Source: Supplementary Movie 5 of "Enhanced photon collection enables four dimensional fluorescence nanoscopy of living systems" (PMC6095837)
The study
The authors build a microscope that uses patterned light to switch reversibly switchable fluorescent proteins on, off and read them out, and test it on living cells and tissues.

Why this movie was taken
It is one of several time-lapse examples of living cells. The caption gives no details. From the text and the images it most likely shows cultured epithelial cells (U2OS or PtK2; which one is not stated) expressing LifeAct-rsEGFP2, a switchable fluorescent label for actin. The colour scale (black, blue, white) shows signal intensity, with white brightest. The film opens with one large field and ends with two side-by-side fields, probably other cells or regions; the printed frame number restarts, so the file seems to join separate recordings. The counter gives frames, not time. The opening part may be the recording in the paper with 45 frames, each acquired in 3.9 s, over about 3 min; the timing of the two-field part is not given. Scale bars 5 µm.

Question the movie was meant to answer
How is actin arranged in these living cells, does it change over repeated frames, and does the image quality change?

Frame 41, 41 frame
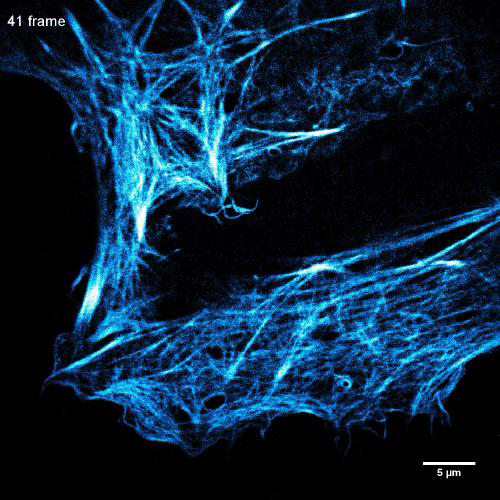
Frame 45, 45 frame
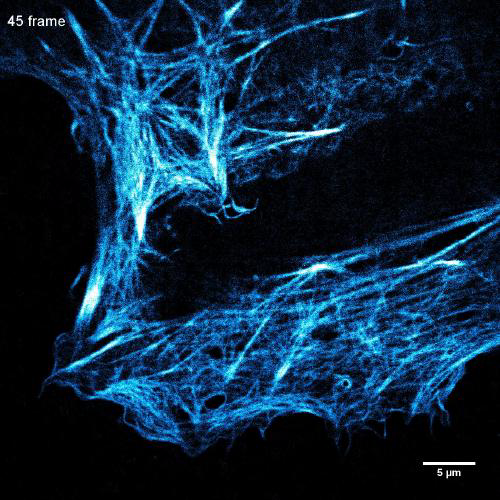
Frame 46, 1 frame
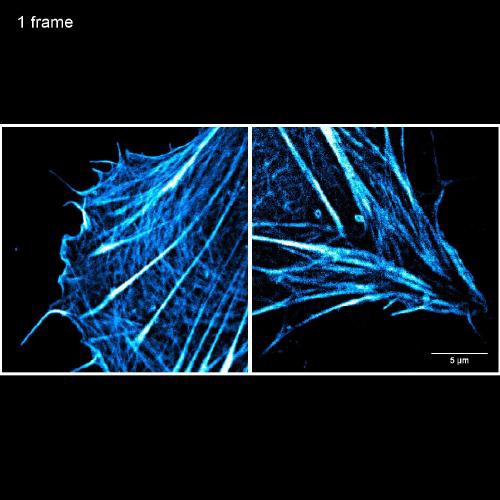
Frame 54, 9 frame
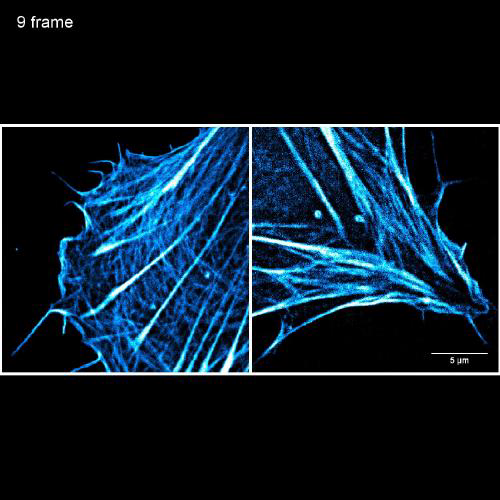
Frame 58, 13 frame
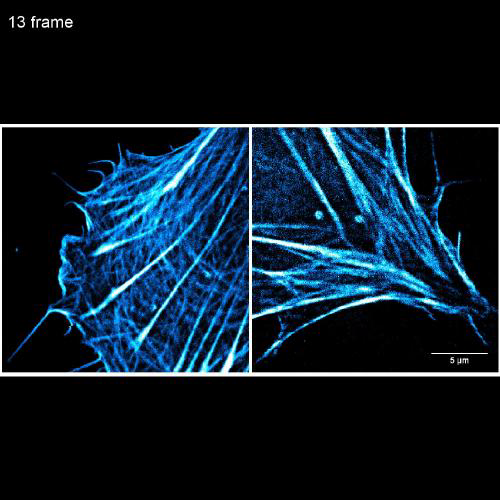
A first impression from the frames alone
Edge spikes fold onto the margin and may be built into the contractile bundle there. Frames show two spikes under the lower bundles swinging in and lying along the edge by about file frame 52. The margin there then looks thick and continuous, and I cannot see the spikes spring back. From other work it is known that filopodia can fold back and supply filaments to lamellar contractile bundles. If that happens here, the flexible spikes and the stable fibres in these notes form one pathway, with edge spikes supplying the tension-bearing arc. Passive collapse of slack retraction fibres could look the same, and projected overlap could thicken the margin without fusion.

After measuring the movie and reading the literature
Two actin spikes zip onto a cell's edge
In one cell, two thin actin spikes beside the curved edge met, touched the edge cable near their tips and closed against it over about ten frames, but the film does not show whether their actin became part of the cable.

What is missing comes first. Whether the spikes' actin becomes part of the contractile cable cannot be tested in this film: there is no myosin or fascin label, no z-stack and no raw intensity. The one available test, adding up the signal, is mixed.

The movement itself is clear, in one event with two spikes in one cell. Along the concave lower edge of the right-hand cell runs a peripheral actin strand, and two free spikes point along it. At first the space beside them is nearly black in most places. Both tips advance by 0.2-0.25 µm per frame while the outer spike swings inward by 1.3 µm, far more than the drift. They meet at frame 50 and touch the arc at frame 52, leaving a lens-shaped gap. This closes near the tips by frame 55 and nearer the base by about 56-58. The first reader's frame 52 is thus contact, not completion. The strands do not part again in the four frames that remain. Supplementary Fig. 12F shows what is by its layout the same cell at frames 1 and 30: the outer spike is there only in frame 1. This agrees with no springing back, but could also mean that the spike was lost.

When spike and arc lie side by side, the signal relative to the neighbouring arc goes from 1.36 to 2.06, and is 1.96 at first merging. It then falls to 1.58 by the last frame, and falls likewise under three other display transforms. White clipping and narrowing of the band from 7.1 to 4.8 pixels may explain this; loss of actin may too. Lasting lateral joining is likely (80%). Incorporation into a contractile bundle remains a minority reading (30%), and passive folding of a retracting web is at least as good an account of the cause.

Most spikes do not do this. By eye, about five in the left field, two new ones in the right field and about six on the opening field's lower margin stayed off the edge. Of two other movies opened, neither shows comparable cells.

The paper plots the start and end of this cell as a phototoxicity check and remarks on movement without retraction; it does not describe the folding in what I read. The biology is known in kind. Lateral filopodia merge into myosin-bearing arcs (PMC2910478), and bundles fuse from the tips like a zipper (PMC7296148). What is left is one well resolved example in which free spikes join an edge strand that already exists.

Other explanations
1) Passive folding of a small retracting web or slack fibres onto the edge, with no incorporation (about 45%). For: a faint web lies between spike base and arc and is drawn in; merged signal declines after closure. Against: tips advance along the edge before contact, though web drawing could do that too. Compatible with lasting joining. 
2) Projected overlap at different heights (about 15%). For: no z-stack, 88 nm display pixels; two stacked strands would also add. Against: band narrows again from 7.1 to 4.8 px and stays single for 4 frames, weak evidence because of clipping. 
3) Spike disassembly after contact, so that it contributes little (about 20%, overlaps with 1). For: the fall in ratio. Against: a clipped display cannot show a true loss. 
4) Drift, focus or display scaling as cause of the folding (<5%). Against: strands followed frame by frame, drift far smaller. Scaling does affect the brightness values.

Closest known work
PMC2910478 (passages opened), nearest: in B16F1 cells lateral filopodia merge, acquire myosin II and become actin arcs; those without myosin disappear. Same: lateral spikes merge and end as part of an arc-like strand. Different: there an arc forms anew behind a lamellipodium with myosin imaged; here spikes join an arc already present and myosin is not imaged. PMC7296148 (passages opened): actin bundles fuse zipper-like from the tips in fibroblasts. Same: tip contact then closure. Different: bundle with bundle inside a lamellipodium. PMC4714978 (passages opened): arcs fuse laterally in U2OS; its introduction cites Nemethova et al. 2008 and Anderson et al. 2008 for recycling of filopodial bundles into arc-like contractile bundles. Nemethova et al. was not opened: the id I tried, a guess, was not in the collection. Left as new: only a resolved example of free spikes joining an existing concave edge arc in a U2OS cell.

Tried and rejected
Mutual attraction (arc pulled outward to meet the spike): the shift at x=365 from about y=298 to 301 is confounded by drift of 1-2 px and by peak blending; dropped. My first claim that signal is conserved on merging holds only for the first merged frame (1.96 against 2.06); by frame 58 it does not hold on the display, so it is no longer used for incorporation. Run-counting for tip detection picked up the arc and was discarded in favour of contour jumps. Speeds per minute are not given because the frame time is not known. My first statement that the source shows nothing of this field was wrong.

